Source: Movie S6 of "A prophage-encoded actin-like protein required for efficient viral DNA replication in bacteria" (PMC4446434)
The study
The authors work with the bacterium Corynebacterium glutamicum, whose genome carries the large cryptic prophage CGP3. They examine two neighbouring prophage genes: alpC, whose sequence resembles that of bacterial actins, and alpA, which they considered a candidate adaptor between AlpC and phage DNA. They ask what the two proteins do after the prophage is induced.

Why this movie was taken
It is the live-cell part of the co-visualization of the two proteins. Cells producing both fusion proteins were treated with mitomycin C beforehand to induce CGP3. Red is AlpC-mCherry; green should be AlpA-eYFP (the file has no colour key), and yellow is where the two signals overlap. A single small crop is shown as a two-colour overlay on black, only 23 by 32 pixels, with no cell outline, labels or scale bar in the frames. There are 14 frames, one every 5 s, for 65 s in total.

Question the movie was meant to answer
Where are AlpA and AlpC relative to each other in a living cell, and does the position or shape of either signal change over about a minute?

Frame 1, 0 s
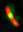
After mitomycin C damages its DNA, this *Corynebacterium glutamicum* cell is expected to have induced the CGP3 prophage, which can then excise from the chromosome and replicate as phage DNA. The prophage brings its own actin relative, AlpC, into a bacterium that lacks MreB, the usual rod-shape actin. Bacterial actins generally polymerise with bound ATP and disassemble after hydrolysis. In plasmid systems such as ParM, an adaptor protein bound to a DNA site couples that DNA to the filament, so polymer growth can move it. AlpA is the candidate for this adaptor role, and the movie tests whether it stays with AlpC and whether either moves within a minute.

At the start, AlpC is already assembled into one elongated, nearly straight structure, probably a filament or a bundle of several. AlpA is concentrated in a single compact focus that overlaps AlpC about two-fifths of the way along, slightly nearer one end. AlpA therefore appears to sit mainly at a discrete site rather than coat the polymer evenly, as might be expected if it were clustered on phage DNA. The DNA itself is unlabelled, however, and overlap at this resolution shows proximity, not binding. A weaker AlpA signal, less than half as bright, lies over the half of AlpC farther from the focus, and more spreads along and beside the nearer half. This could be AlpA loosely associated with the polymer, an unbound pool, or AlpC signal leaking into the AlpA channel.

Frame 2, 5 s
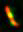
The AlpC structure and its AlpA focus stay together over these 5 s. AlpA holds the same place along the filament, nearer one end, so nothing here shows it being carried along by the polymer. A freely diffusing protein would usually spread through a cell this small within about a second, so a focus that persists suggests AlpA is held there, perhaps by AlpC, by phage DNA or by both.

The AlpC end farther from AlpA has dimmed at its tip, and that half of the filament lies slightly differently. Subunit loss could cause this, but so could a small bend or tilt out of focus, and the difference is only about a twentieth of the filament's length. The weaker AlpA signal on this half brightens and gathers into a patch that overlaps AlpC but lies slightly to one side, while the signal beside the nearer half begins to fade. A second, weaker AlpA association on the far half is therefore possible, though two time points cannot tell it from a passing fluctuation or from leakage of AlpC signal.

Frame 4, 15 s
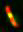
AlpC holds its length and orientation over these 10 s, and AlpA remains one main focus at the same place along it. The far tip that dimmed earlier stays faint but recedes no further, which argues against continuing disassembly from that end. In other systems, an unprotected ParM filament that loses its ATP cap shortens rapidly. AlpC seems to differ: later work reports no such dynamic instability, and polymer that forms even with ADP [PMC5539076]. A structure that simply persists, perhaps as a bundle, fits that, although balanced subunit exchange is also possible and a uniform label cannot separate the two.

AlpA now overlaps AlpC more squarely, after lying slightly to one side with a weak flank that has largely gone. The focus may have shifted sideways on its tether, but the change is very small and could come from filament or cell movement between the two colour exposures. The weaker AlpA patch on the far half dims at 10 s but is still there at 15 s, so it has now persisted, at about half the brightness of the focus, since the start. That makes a weak second association more plausible than a flicker. The signal that appears away from the filament at 10 s and is almost gone by 15 s has a blocky outline typical of video compression, so it is poor evidence for unbound AlpA.

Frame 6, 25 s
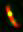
AlpA creeps along AlpC toward the end it already lay closer to. Its focus moves that way by about 5% of the filament's length by 20 s, then only slightly more by 25 s, and becomes rounder, exposing a stretch of AlpC that it covered at 15 s while the bright part of the filament stays in place. AlpA therefore seems to move relative to the polymer rather than with the cell, and the weaker AlpA patch on the far half stays behind, which an offset between the two colour exposures would not explain. The whole shift is under a tenth of the filament, however, so tether jiggle or a compacting cluster explains it as well as directed transport would. If movement continues one way, a polymer-driven pull or push becomes plausible; a return would favour confined wobble.

A gap in AlpA now separates the focus from the weak patch although AlpC is equally bright in both places, so simple leakage of AlpC signal is a poor explanation for the patch; the AlpC display is saturated, though, so this is not excluded.

The far AlpC tip remains faint but now reaches slightly farther. Slow subunit addition could do this, as could the tip tilting back toward focus, and either weakens the idea of lasting loss there.

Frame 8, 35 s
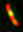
The AlpC filament seems to shift lengthwise while AlpA largely stays behind. The end nearer AlpA shows faint new signal at 30 s and is bright by 35 s, when the far end has also drawn back by a similar amount, so overall length hardly changes. Treadmilling, with subunits added at one end and lost at the other, would produce this, as would the whole polymer sliding. Later work suggests that AlpC probably does not treadmill and that its filaments bundle and may slide along each other [PMC5539076], which favours sliding. Without fixed marks along AlpC, these cannot be separated here.

AlpC and the AlpA focus also move sideways together by about the same small distance, as expected if the cell or field drifts. Because the two signals share that step but not the lengthwise one, a simple timing offset between the exposures is a less likely cause of the lag. AlpA now lies farther from the nearer tip than at 25 s, so the creep toward that tip has not continued, weakening the case for directed transport. AlpA may be held by something slower, perhaps phage DNA, while contacting AlpC loosely, though the shifts are only about a twentieth of the filament's length. The weaker AlpA signal on the far half persists and overlaps AlpC more clearly, so a weak second contact remains possible.

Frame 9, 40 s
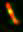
AlpA and AlpC now move as one unit. The filament shifts lengthwise again, with the end nearer AlpA leading, and the AlpA focus advances by about the same small distance, so its spacing from both tips hardly changes. Simple treadmilling fits this poorly: subunits inside a treadmilling filament stay put, so AlpA bound to them would drift toward the shrinking end. Sliding of the whole filament with AlpA attached fits better, but drift of the cell or field would look identical, and there is no cell outline to rule it out.

This weakens my suggestion at 35 s that something slower holds AlpA back; that lag may have been loose tethering.

The AlpA focus is slightly dimmer and a little off the filament axis but no smaller, so nothing suggests that AlpA is leaving. The weaker AlpA signal on the far half appears to shift the same way and keeps about the same distance from the far tip, as it would if it too were attached to AlpC, or if everything drifted together.

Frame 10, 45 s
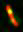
AlpC slides back along its own axis while the AlpA focus stays almost still. The end nearer AlpA draws back by about a tenth of the filament's length and the far end reaches farther by a similar amount, so length is roughly kept and AlpA now sits closer to the nearer tip. Reversal within 5 s argues against steady treadmilling, since filament polarity should set one direction, and fits a filament jostling back and forth. Cell drift alone should carry both proteins together, although movement between the two colour exposures could still separate them.

The weaker AlpA patch on the far half also keeps its place as AlpC slides. Both AlpA signals staying put while the polymer moves is what an offset between the colours would give, so this step alone is weak evidence that AlpA travels along AlpC. If it is real, the joint movement at 40 s no longer shows firm coupling: AlpA may contact AlpC loosely while something else, perhaps phage DNA, steadies it. The AlpA focus has regained its brightness, so the slight dimming at 40 s was probably defocus or fluctuation, not bleaching. The far tip itself is mostly AlpC alone, but the weaker patch just inside it persists, so a second AlpA association is still possible.

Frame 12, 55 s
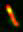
AlpA edges toward the nearer end of AlpC while the polymer itself holds its place. Its focus stays still until 50 s, then shifts about a pixel by 55 s and stretches slightly along the filament. Neither AlpC tip moves appreciably, so this step is not explained by whole-filament sliding or simple cell drift, though a shift between the two colour exposures could still produce it.

AlpA may be wobbling on a loose tether, or moving along AlpC as individual filaments in a bundle grow or slide, with the bundle's outline unchanged. A single small step cannot distinguish these. AlpC still extends beyond AlpA, unlike the simple ParM arrangement in which the adaptor caps a growing tip, unless AlpA sits at the end of a shorter filament within the bundle.

The far tip dims slightly and recovers, again without shortening. The weak off-filament AlpA patch changes place at 50 s and vanishes by 55 s, which fits unanchored protein or noise.

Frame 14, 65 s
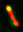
AlpA moves along AlpC until it sits almost at the nearer end, the clearest relative movement of the movie. Its focus advances by about 6% of the filament's length by 60 s and a little more by 65 s, in the same direction as the step before. The AlpC shaft and far end stay in place, so whole-cell drift is a poor explanation. The weaker AlpA signal on the far half also stays behind, so the distance between the two AlpA signals grows, which an offset between the colour exposures cannot explain. A steady run makes random wobble less likely, though a loosely tethered focus could still drift this way.

AlpA may be pushed at the tip of a filament growing within a stable bundle, or slide along the polymer. Later work favours the first for AlpA foci: a growing AlpC filament that slides along others would carry AlpA at its tip [PMC5539076]. The AlpC beyond AlpA is as bright as before and its end draws back no more than it wavered earlier, so the gap closes mainly because AlpA moves, not because AlpC is visibly lost ahead of it. My contrast at 55 s with ParM's tip-bound adaptor is now weaker.

Over 65 s, AlpA remains one main focus on a persistent AlpC structure but changes position along it. Whether it carries phage DNA cannot be seen here.

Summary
AlpC, the prophage's actin relative, is already polymerised at 0 s as one long filament or bundle, and AlpA sits on it as a single main focus. In ParM-type systems, an adaptor links such a polymer to DNA so that growth moves the DNA.

From 0 to 15 s, AlpA stays about two-fifths of the way along AlpC. It steps toward the nearer end by 20 s; from 30 to 45 s AlpC itself shifts lengthwise and back, so AlpA's position on it wavers. From 50 to 65 s AlpA moves almost to that end while the shaft and far end stay in place.

Side by side, the frames show a net shift of a little over a quarter of the filament length, about half of it in the last 15 s, which revises my step-by-step reading of wobble. The AlpC stretch from AlpA to the far end lengthens by more than half, and the stretch beyond AlpA shortens to about a third, while total AlpC length and brightness change little. A filament growing behind AlpA and sliding along a bundle, as later proposed for AlpA foci [PMC5539076], or AlpA sliding along AlpC could explain this, but phage DNA is unlabelled.

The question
This movie answers the question partly. On position the answer is clear for this cell: AlpA is one main focus overlapping AlpC throughout, first partway along (0 and 15 s) and finally near one end (65 s). AlpA changes position along AlpC, best seen by comparing 15, 50 and 65 s. The far AlpC end is nearly where it began and a weaker AlpA signal on the far half stays behind, so neither whole-cell drift nor an offset between colours explains it. The relative jumps at 35 and 45 s are less secure, because AlpC moved while AlpA did not. AlpC keeps its elongated form and roughly its length. The movie does not show binding, DNA transport or the cause of movement. The authors' legend places the final position at the cell pole, but no outline shows the pole here, and it is one coarse crop of one structure.

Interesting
1. AlpA moves in bursts: a step by 20 s, little secure progress for about half a minute, then a steady run from 50 to 65 s, with no visible loss of AlpC ahead of it. Pushing by a filament that grows intermittently within the bundle could do this, as could a tether that catches and releases. My confidence is moderate in the final run and low in the cause. Bleached marks on AlpC, plus an ATPase mutant, would separate growth from sliding.

2. AlpC shifts lengthwise, yet the whole structure does not collapse within 65 s. The study's own bleaching movie of AlpC-mCherry shows little return of signal to a bleached stretch by 40 s and more over the following minutes, so many subunits may stay in place through a movie this short. I am fairly sure of the persistence, but not of its cause, since those are different cells. Cryo-electron tomography could reveal bundles.

3. A weaker AlpA signal, about half as bright as the focus, lies on the far half of AlpC throughout and stays roughly in place while the main focus travels. It may be a second, more stationary AlpA association, perhaps on another phage DNA copy. AlpC is equally bright in the gap between the two signals, so simple leakage fits poorly, but the saturated display leaves it possible. My confidence is moderate that the signal persists and low about what it is. Single-label controls, higher resolution and tagged CGP3 DNA would test it.

